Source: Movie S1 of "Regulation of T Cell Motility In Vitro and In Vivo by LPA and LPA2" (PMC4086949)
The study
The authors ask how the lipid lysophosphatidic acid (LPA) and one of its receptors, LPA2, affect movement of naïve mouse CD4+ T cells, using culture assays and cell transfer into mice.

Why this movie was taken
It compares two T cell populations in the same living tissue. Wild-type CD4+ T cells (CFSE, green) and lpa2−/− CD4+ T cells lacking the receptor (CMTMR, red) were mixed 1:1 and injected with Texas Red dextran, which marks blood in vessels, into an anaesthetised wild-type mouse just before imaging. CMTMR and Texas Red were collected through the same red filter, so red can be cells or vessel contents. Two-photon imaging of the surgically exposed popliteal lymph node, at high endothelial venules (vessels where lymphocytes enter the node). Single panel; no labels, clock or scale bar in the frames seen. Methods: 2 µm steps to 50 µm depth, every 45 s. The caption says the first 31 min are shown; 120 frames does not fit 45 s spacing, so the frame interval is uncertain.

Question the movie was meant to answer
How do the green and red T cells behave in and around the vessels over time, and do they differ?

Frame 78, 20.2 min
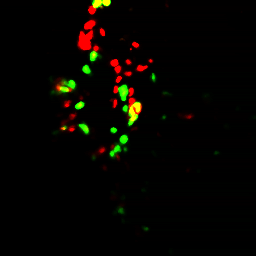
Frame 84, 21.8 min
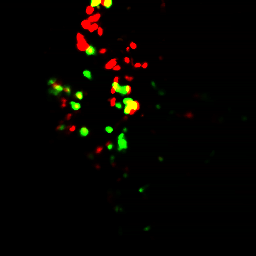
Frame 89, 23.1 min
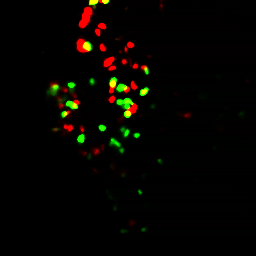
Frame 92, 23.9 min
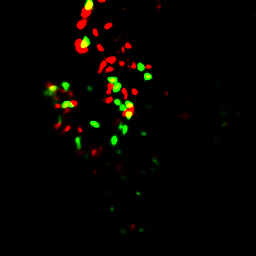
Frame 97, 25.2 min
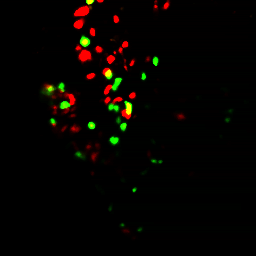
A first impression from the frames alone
The cells scattered beyond the dense zone look mostly wild-type. Seen: from about 20 min small, dim CFSE-labelled cells are dotted well away from the files, toward the bottom and lower right, and several are still there at 31 min. Red bodies out there are fewer and fainter, although red is abundant in the dense zone. Inference: wild-type cells may leave the entry sites for open tissue earlier, which would be a dispersal effect of LPA2 separate from arrival or local speed. Caution: a few dim CFSE cells lie in this direction at 0 min, so some may sit along another vessel branch, and CFSE may simply be easier to detect at depth than CMTMR.

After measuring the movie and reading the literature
Sparse lower cells lean weakly wild-type
In one movie, the sparse area below the crowded vessel zone holds 18 wild-type and 11 receptor-lacking T cell tracks, which cannot be told apart from the equal mix injected, and only 3 of 59 sparse tracks began beside the crowd, so earlier spreading by wild-type cells is not shown.

The deciding tests, distance in 3D, depth correction and a dye swap, cannot be run on this single flat movie, so the cause stays untested.

The first reader saw wild-type (green) T cells dotted below and to the lower right of the crowded vessel zone and suggested that cells with LPA2 leave the entry sites sooner. What is seen is weaker. Below the ring there are 18 green and 11 red tracks; to the right, 13 and 17; in the dense zone, 62 and 108. The lower strip differs from the dense zone (p=0.013; 0.006 to 0.041 over 15 settings), but not clearly from the equal mix injected (p=0.26; 0.05 to 0.40). The contrast therefore leans on the red excess in the dense zone, where red also includes vessel dye. Green spots lead red below in all six ten-frame blocks after frame 60, narrowing late to 7.4 against 5.9 per frame when dim cells are counted. There is no lead on the right.

Dispersal is not shown. Three of 59 sparse tracks began within 12 pixels of a bright dense cell, and green cells lie along this line in the first frame. Broken tracks could hide some journeys. Lower tracks do move outward more often than inward, but in both colours: green 8 out and 3 in, red 7 out and 1 in. Dense-to-sparse crossings number 5 green and 2 red, too few to decide. My own first idea, cells coming into focus, also explains only part: 10 of 29 lower tracks brighten and 6 dim. I infer a roughly mixed population on another branch or at another depth, with dim red cells under-counted. A threefold red disadvantage would equalise the lower counts, but would not reach the dense ratio.

The source paper already draws the reader's conclusion from this movie: receptor-lacking cells seemed trapped at the vessel border while wild-type cells extravasated more easily. Its Figure 5E-G show about twice as many wild-type intranodal tracks at 0-15 minutes and similar numbers later. It does not plot genotype by distance. A 2016 study did, at 90 minutes: equal near the vessels, receptor-lacking cells more frequent beyond 50 micrometres (PMC4755752), the opposite direction at a later time.

What remains is a modest lower lean in one movie with one dye assignment. A brief early lead that later reverses is possible, at about 8%, resting on nine early tracks.

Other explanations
(1) Earlier wild-type departure (a real LPA2 dispersal effect), about 20%. For: bottom vs dense OR 2.85; automatic dense-to-sparse tracks 5 green vs 2 red; more WT intranodal symbols at 0-15 min in Fig 5. Against: 3 of 59 sparse tracks start beside the files; outward movement is not greater in green (8 of 18) than red (7 of 11); no lead on the right; red catches up. One of the 5 green crossings (f87-99) I looked at is real short movement beside the files, but the later large green cell at far right appears as a fresh streak (frames 101-102) and cannot be linked. (2) Dye detectability alone, about 20%. For: bottom red spots dimmer (median 19 vs 24), ratio falls with threshold. Against: the equally dim right zone shows no green lead; lead persists at the lowest threshold. (3) Compression or segmentation artefact, under 5%: spots persist for tens of frames; planted-spot recall equal. Contributor to the best reading: red excess in the dense zone from vessel dye, debris and clipping (small red debris rises after about frame 106).

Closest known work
PMC4755752 (eLife 2016; opened): nearest direct test. DiD WT and CMTMR Lpar2-/- CD4+ T cells co-transferred, fixed nodes at 90 min: comparable within 50 um of HEVs, Lpar2-/- more frequent beyond 50 um, slower intranodal movement. Same question; differs in time and method, and is opposite in direction for distant cells. PMC4086949 (source; opened): already claims easier WT exit from the HEV on this movie. PMC9715433 (opened by keyword): stepwise HEV crossing, cites Bai 2013 (not opened) for autotaxin/LPA in release to parenchyma; no LPA2 test in passages read. Left as new: only the count by zone in this movie, which is inconclusive.

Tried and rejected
Focus drift as the main cause: lowered, since only 10 of 29 bottom tracks brighten, although pooled bottom brightness rises in both colours (90th percentile 34 to 122 green, 26 to 74 red, frames 31-60 to 93-120). Wild-type-specific outward movement: not seen (8 of 18 green, 7 of 11 red). The large green cell at far right as an emigrant: link not trusted. Spot counts at four thresholds, 15 tracking/zone settings, planted spots and artificial dimming all run. Depth could not be recovered from the projection; clipping at 255 prevents a dye calibration in the dense zone. Drift (about 30 px) is approximate because moving cells influence it.

